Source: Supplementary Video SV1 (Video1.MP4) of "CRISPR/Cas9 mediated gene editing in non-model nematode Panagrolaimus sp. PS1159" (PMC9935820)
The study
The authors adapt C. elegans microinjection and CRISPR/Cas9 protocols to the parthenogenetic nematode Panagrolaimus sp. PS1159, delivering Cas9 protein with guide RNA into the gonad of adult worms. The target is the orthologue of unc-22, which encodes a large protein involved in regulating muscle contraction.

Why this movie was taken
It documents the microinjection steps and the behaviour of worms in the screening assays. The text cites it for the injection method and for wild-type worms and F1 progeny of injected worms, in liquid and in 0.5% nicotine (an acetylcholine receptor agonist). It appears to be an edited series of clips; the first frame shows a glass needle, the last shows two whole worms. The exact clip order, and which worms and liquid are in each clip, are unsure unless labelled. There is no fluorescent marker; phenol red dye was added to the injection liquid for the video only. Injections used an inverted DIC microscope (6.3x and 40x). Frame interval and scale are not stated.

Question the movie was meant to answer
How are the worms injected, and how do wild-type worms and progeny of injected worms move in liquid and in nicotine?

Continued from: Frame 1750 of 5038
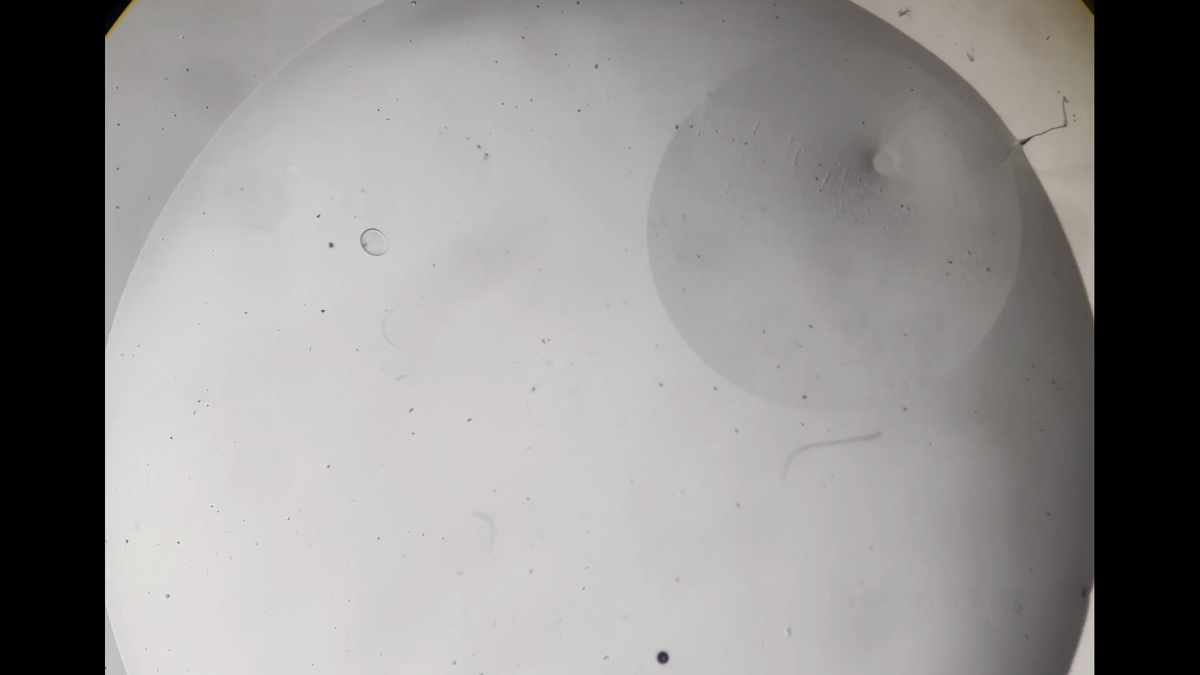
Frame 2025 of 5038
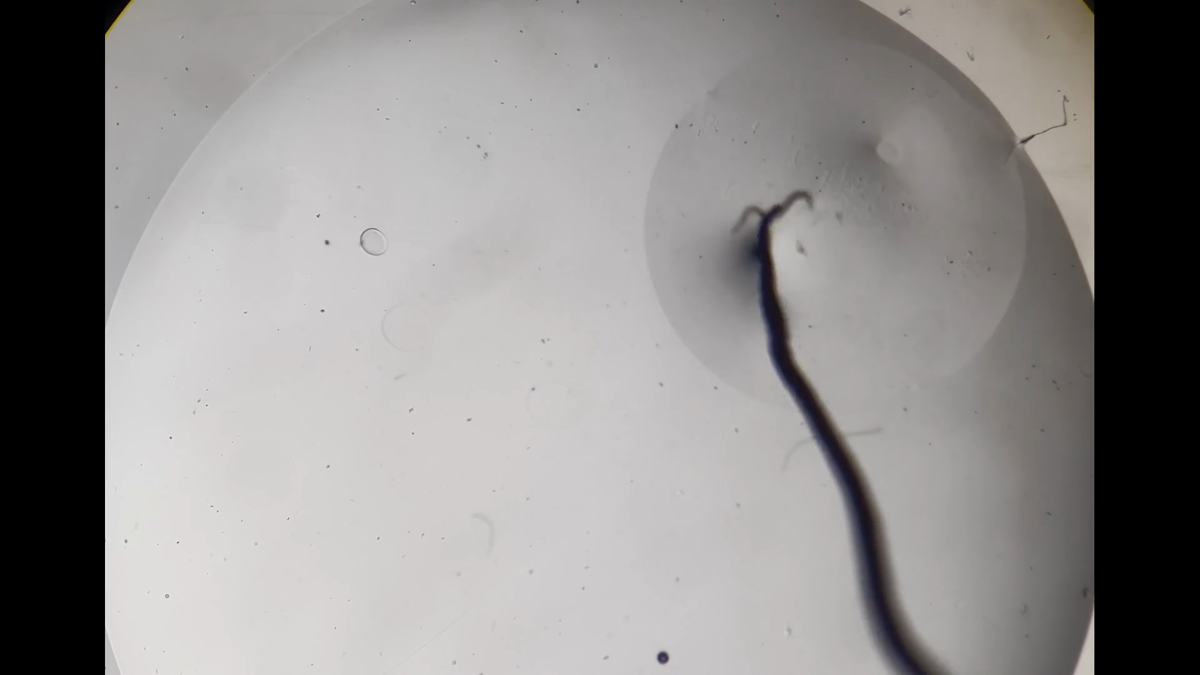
The picked PS1159 adult is now being rinsed before injection. A hair-like pick carries it into the inner disc, and the caption "Wash in M9" identifies that disc as probably an aqueous M9 droplet under oil, so trapped air now looks unlikely. M9 is a buffered salt solution used for *C. elegans*. Rinsing probably removes bacteria that could clog the needle, enter the wound or stop the cuticle sticking to the pad, while its salts limit osmotic stress on the animal.

The worm is left tightly bent when the pick withdraws, then lies in a more open wave as the pick returns. Body-wall muscle probably drives this change, though liquid flow or a push could contribute. Finally the worm drapes across the pick tip, probably being retrieved. Small fragments remain nearby, perhaps food washed off.

The slender thread outside the droplet never moves, so a fibre or scratch is still likelier than a worm. This adult appears not to have been injected yet, so its movement says nothing about unc-22 loss.

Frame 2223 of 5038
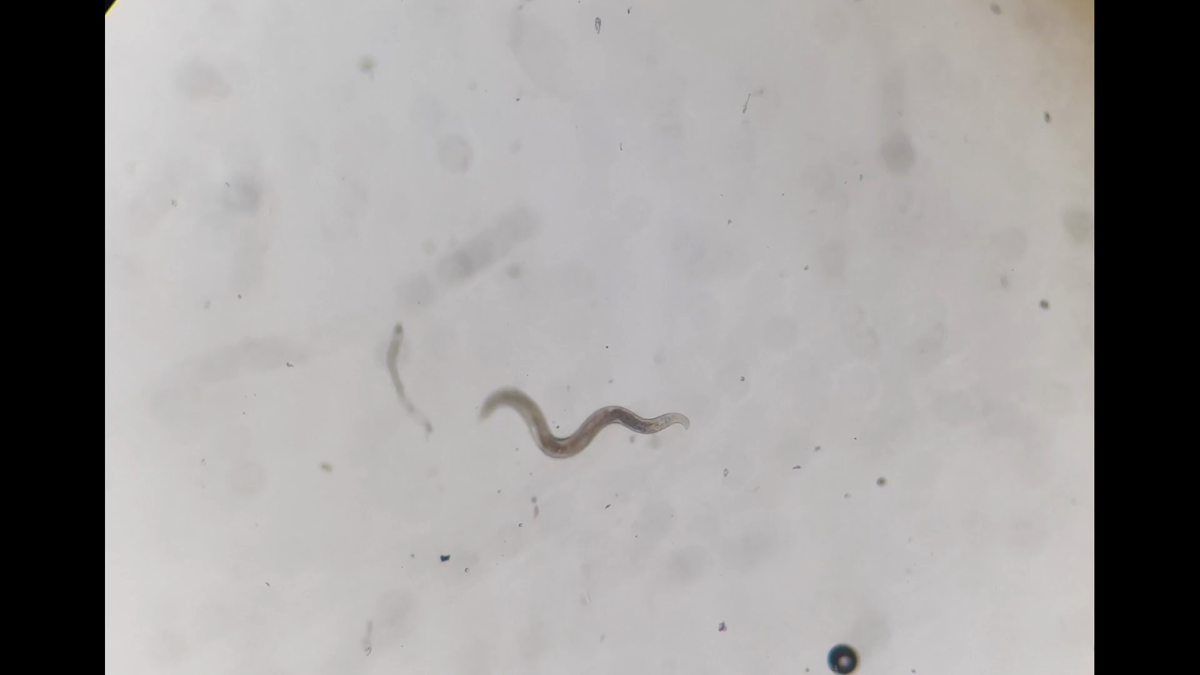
The PS1159 adult is alive and its neuromuscular system is working, but it is not yet held still for injection. The pick carries it out of the M9 droplet, confirming the retrieval suggested earlier, and leaves it in the surrounding oil. With the pick gone, the worm passes from a hook to an open S and then a C. Body-wall muscle must be driving these bends, which strengthens the earlier reading of its movement in M9. The worm stays near where it was released, one end shifting less than the other. Oil may give it little to push against, or its cuticle may be starting to stick to the pad.

The movie then shows a magnified worm in a sinuous posture. It is very probably the same animal, because the slender body beside it and the dark round spot below keep the same arrangement as before the magnification. Dark granular material along most of the worm is probably intestine, while one tapered end is clear; the gonad cannot be distinguished with confidence. The slender body lay on the pad as a faint curve before the worm was set down, so it is not offspring of this animal and is more likely debris or a fibre. No needle is present, so the germline remains unedited.

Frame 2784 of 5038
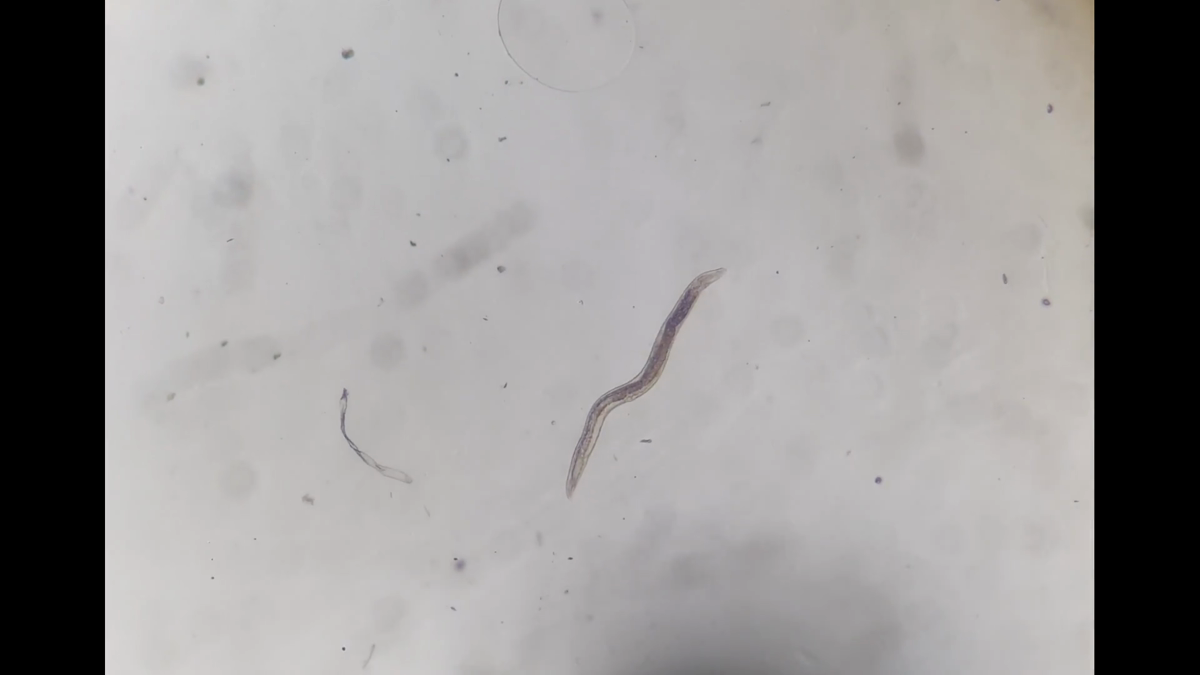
The PS1159 adult becomes stuck down, so its body-wall muscle can no longer move the gonad far from a needle. At first it was still free, shifting its bends along the body and hooking one end before the tool touched it, which weakens the earlier suggestion that the cuticle was already sticking. The eyelash tool is then pressed across the body again and again, under the caption "Stick worm to the pad using eyelash". One end becomes fixed while the other still hooks; that end is then straightened, and both ends keep their places after the hair lifts away, with only slight change in the midbody curve.

Both ends are now in focus, as expected of a body lying flat. The dry agarose probably draws water from beneath the cuticle and holds it by capillary adhesion. Muscle may still be contracting against this hold, so stillness need not mean paralysis.

The slender body nearby looks translucent and collapsed, with no obvious gut, so it is probably a shed cuticle or other debris. The gonad remains unresolved and uninjected.

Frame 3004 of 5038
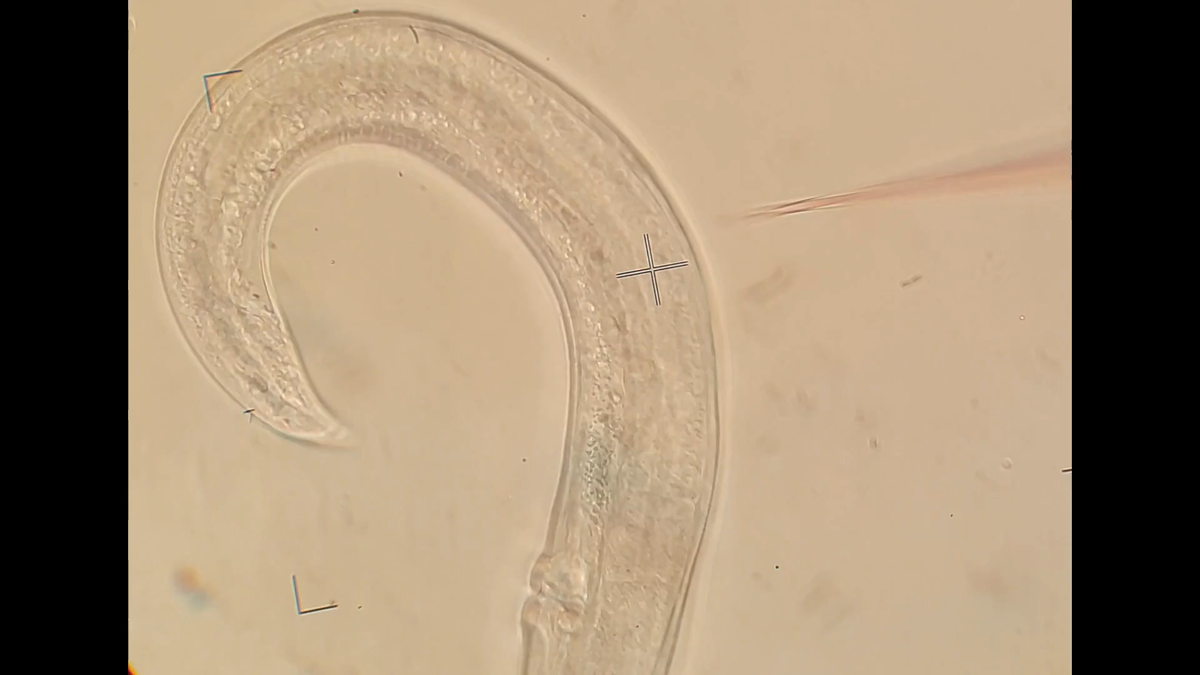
The PS1159 adult is now held well enough for its germline to be targeted, but it has not been injected. On the injection microscope, most of the body keeps its hook-and-wave posture while the dyed needle is lowered into focus. The end farthest from the hook then curls sharply, so body-wall muscle still works and stillness elsewhere reflects adhesion, not paralysis. The changed posture means this may be a different or remounted worm.

At higher magnification, a pair of lip-like swellings on one side near midbody is probably the vulva. The hooked end tapers to a point with no visible pharynx, so it is probably the tail and the curling end the head. Other *Panagrolaimus* have one ovary that runs forward from the vulva and folds back past it, so the paler band near the needle, behind the vulva on the opposite side, is plausibly the reflexed ovary. The tip remains outside the cuticle and no dye is evident within the worm.

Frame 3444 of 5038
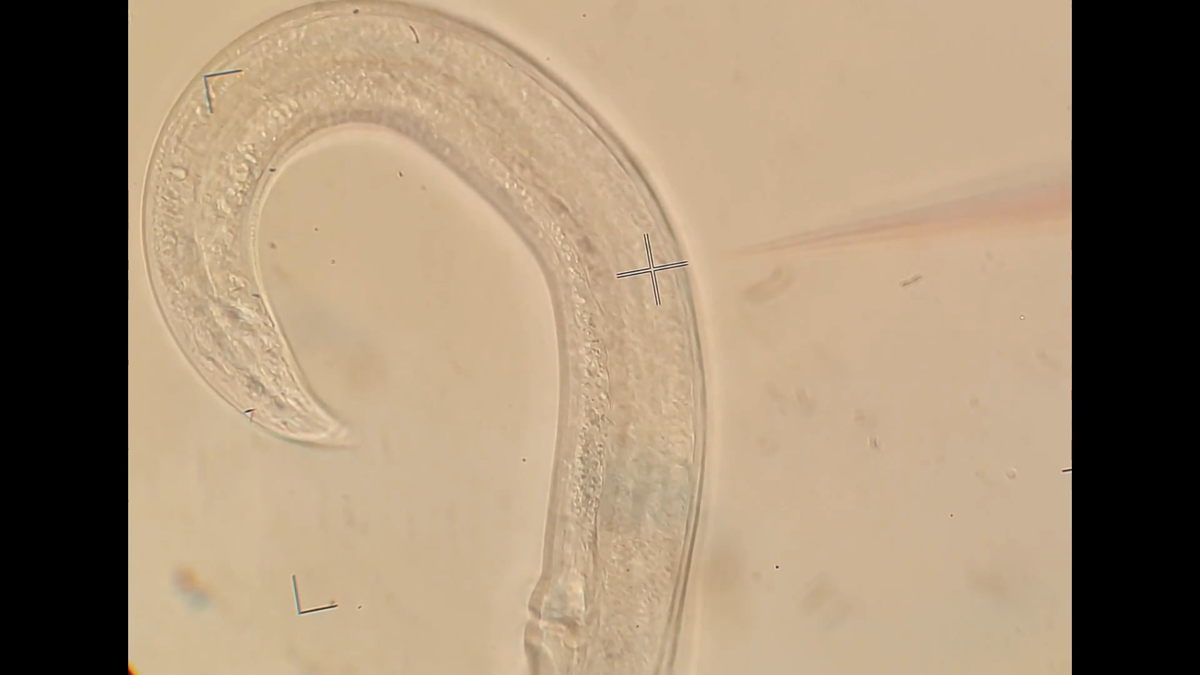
The PS1159 germline has still not been injected; the needle is being lined up with it. The tip moves opposite the pale band on the side away from the vulva and then waits just outside the cuticle, with no dent in the body wall, dye inside the worm or swelling. As the focus is adjusted, the tip and the body's interior sharpen only briefly together. The tip later blurs while the cuticle edge is crisp, so it probably lies at a different depth. Depth matters because a level mismatch could put Cas9–guide RNA into the intestine or body cavity, where it would be less likely to reach oocytes.

The pale band shows faint rounded outlines, distinct from the coarse granular column on the vulval side that is probably intestine. This modestly supports the band being reflexed ovary with germ cells.

The tail tip stays fixed while the body between tail and vulva shifts slightly, mostly early. Weak muscle contraction against incomplete adhesion could do this, as could settling on the drying pad.

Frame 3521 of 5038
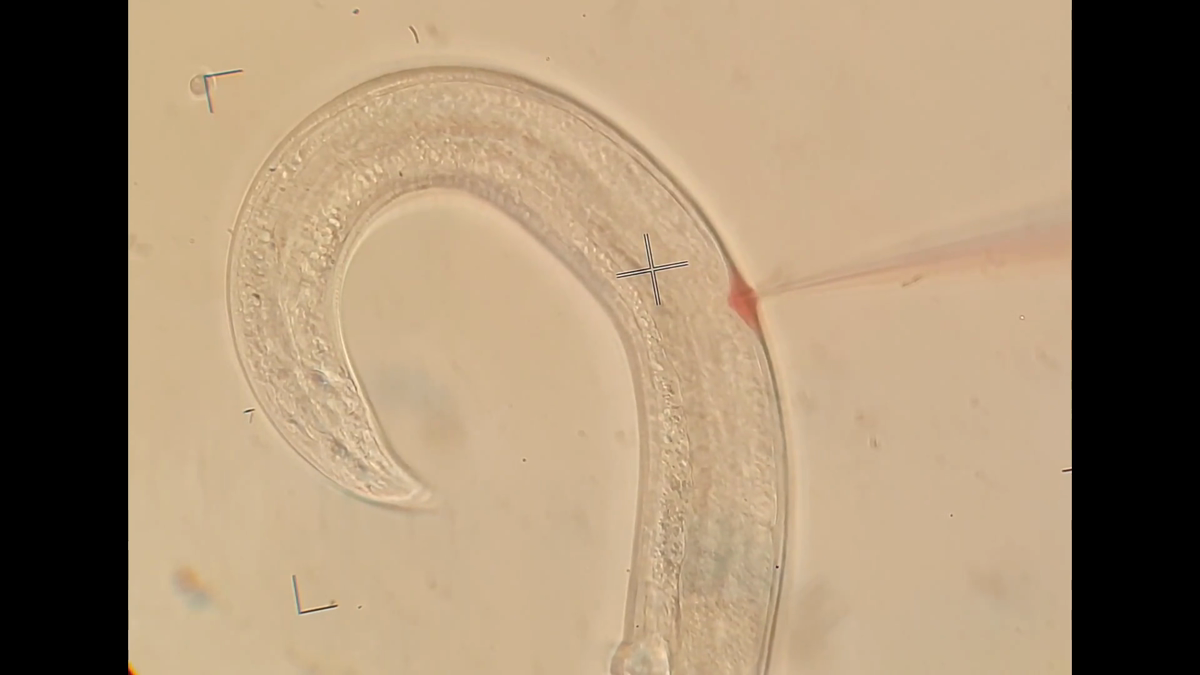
The injection liquid has reached the worm, but the germline has probably not yet received it, because the needle is pressing in the cuticle without visibly breaching the gonad. The whole animal shifts toward the tip with its posture nearly unchanged, as expected from stage movement and not muscle contraction, so adhesion is holding. Phenol red-dyed liquid appears at the point of contact and grows into a sharply bounded wedge, which drew out along the body surface before its growth slowed.

That shape fits liquid escaping into the dent and wetting the cuticle beneath oil; a small pocket just under the cuticle cannot be excluded. The nematode cuticle is a tough, flexible collagen layer kept taut by internal pressure, so it can indent before it punctures.

The leak confirms that the tip is open. No dye spreads along the pale band, the probable ovary, and it does not swell, so there is no evidence that Cas9–guide RNA has reached germ cells.

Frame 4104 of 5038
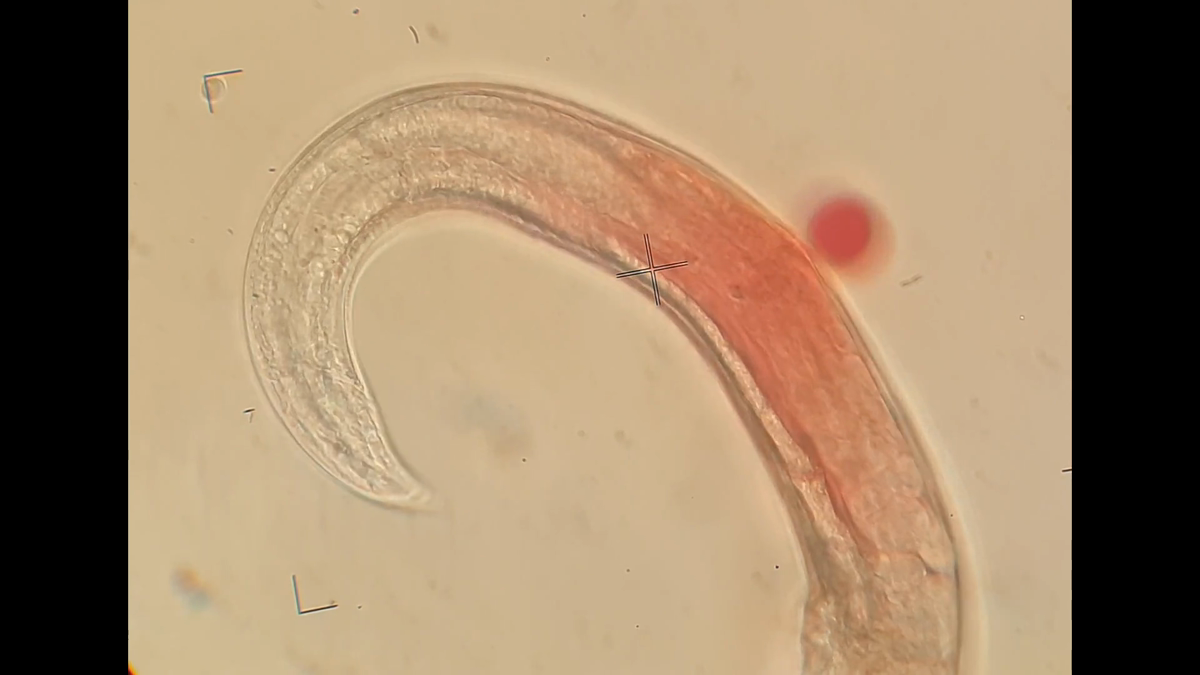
The gonad has now received injection liquid. The needle first dents the body wall much more deeply; the wall then springs back with the tip inside, supporting the earlier reading that the wedge was mostly liquid held outside. The caption "Inject into the gonad" confirms the target, which fits the pale band being ovary. The tip then sits inside for about 100 frames with no visible release. A dense phenol red-dyed cloud then appears in the band and spreads both ways along it until withdrawal, while the granular intestine and tail stay comparatively clear. Such fast, soft-edged spread fits the open shared cytoplasm of a syncytial germline, with boundaries near the vulva perhaps marking oocytes. However, dye also runs as a line beside the intestine, so some may be in another gonad limb or the body cavity.

As the needle withdraws, a dyed drop swells at its tip and is left in the oil, so it is mostly liquid that never entered the worm. A thin dyed layer briefly lines the wounded side, probably a small leak. The densest dye inside then pales slightly while the stained length hardly changes. The midbody swings abruptly outward while the tail stays fixed, through muscle contraction, injection pressure or loosened adhesion.

Phenol red is far smaller than Cas9–guide RNA, so it does not prove how far the complex reached or that editing began.

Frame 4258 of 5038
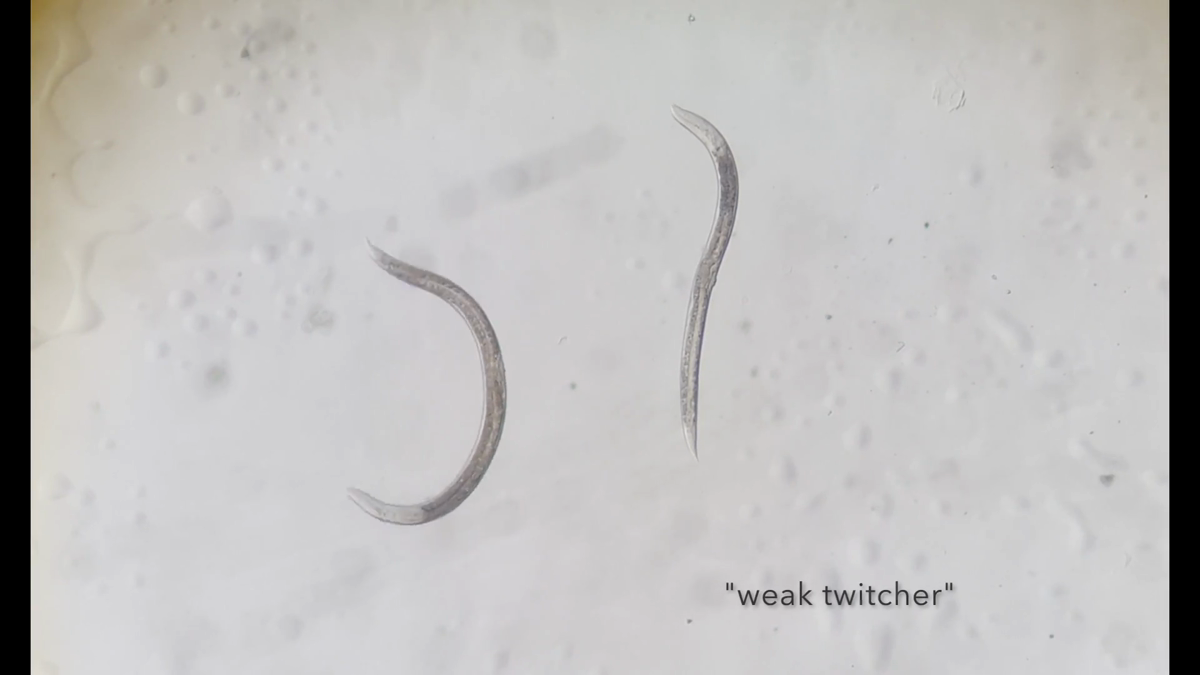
The movie has moved from germline delivery to its possible outcome in body-wall muscle. One worm repeatedly throws its whole body into deep C-shaped bends to opposite sides, about one full cycle every 60 frames, while its neighbour holds one shallow S throughout. Such thrashing needs dorsal and ventral muscle to contract and relax in turn, so the thrasher's neuromuscular system works. The still worm's tail sways very slightly in step with the thrasher's beats, as expected of a passive body rocked by stirred liquid. That argues against a firmly stuck tail, and no twitch of its own is resolved.

The caption "weak twitcher" does not say which worm it means, and neither liquid nor genotype is shown. In *C. elegans*, nicotine paralyses wild type while unc-22 mutants twitch severely, and *Strongyloides* gives a similar result (PMC5650185). If this drop holds nicotine, the still worm could be a paralysed wild-type-like animal and the thrasher a mildly affected F1 of an injected mother, perhaps mosaic or with a working copy left. If it does not, the still worm could be the affected one, or could be resting or unhealthy. Its clear front end, dark gut and midbody bump, probably the vulva, suggest an intact adult.

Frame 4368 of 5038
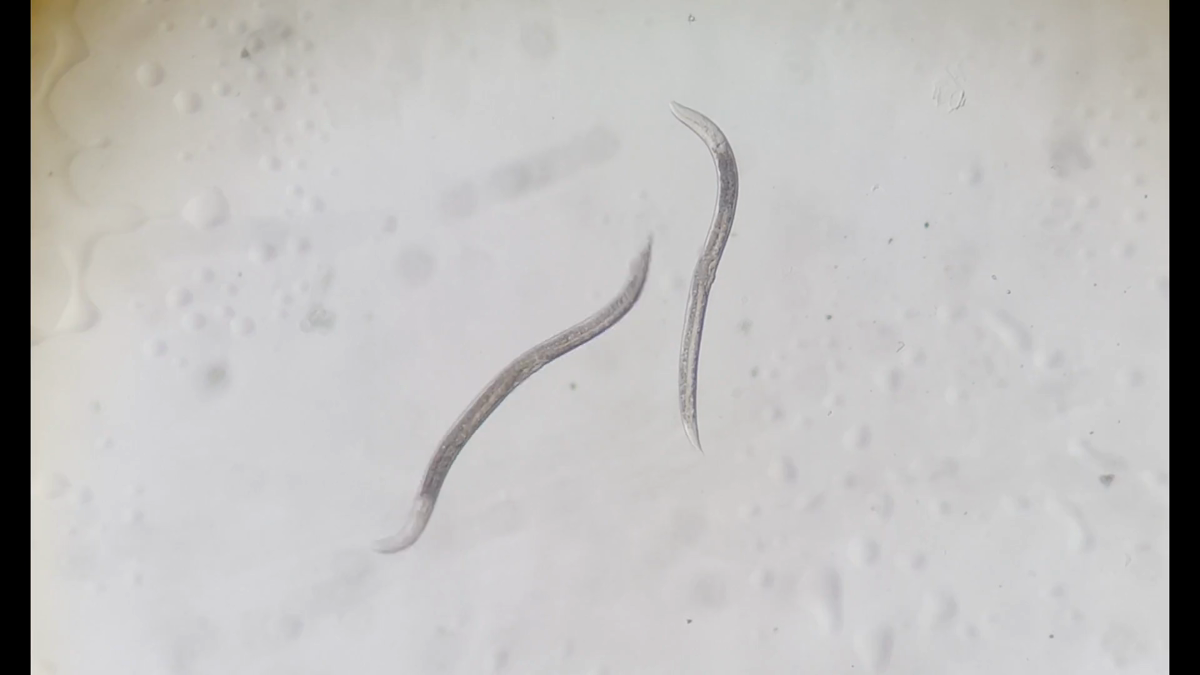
The two worms stay sharply different, so the cause lies between the animals, even if something in the liquid they appear to share, such as nicotine, reveals it. The thrasher alternates between C-bends to opposite sides at an unchanged pace, passing through S shapes in which its ends have begun to turn while the midbody still carries the old bend. Dorsal and ventral body-wall muscles therefore contract in turn, with timing offset along the body. It advances little. Such beating would be expected of an untreated worm, but also of one whose muscle keeps working in nicotine.

The quiet worm keeps its shallow S, and its tail still sways slightly with each of the neighbour's beats. Near the end the thrasher's tail sweeps onto or very close to its hind body, which then shifts by a small fraction of its width. Timing and size fit a passive push and not a twitch, and a body that yields this easily is unlikely to be firmly stuck down.

The clip therefore does not show which worm, if either, has lost unc-22. Filming each worm with and without nicotine would separate paralysis from mutant twitching.

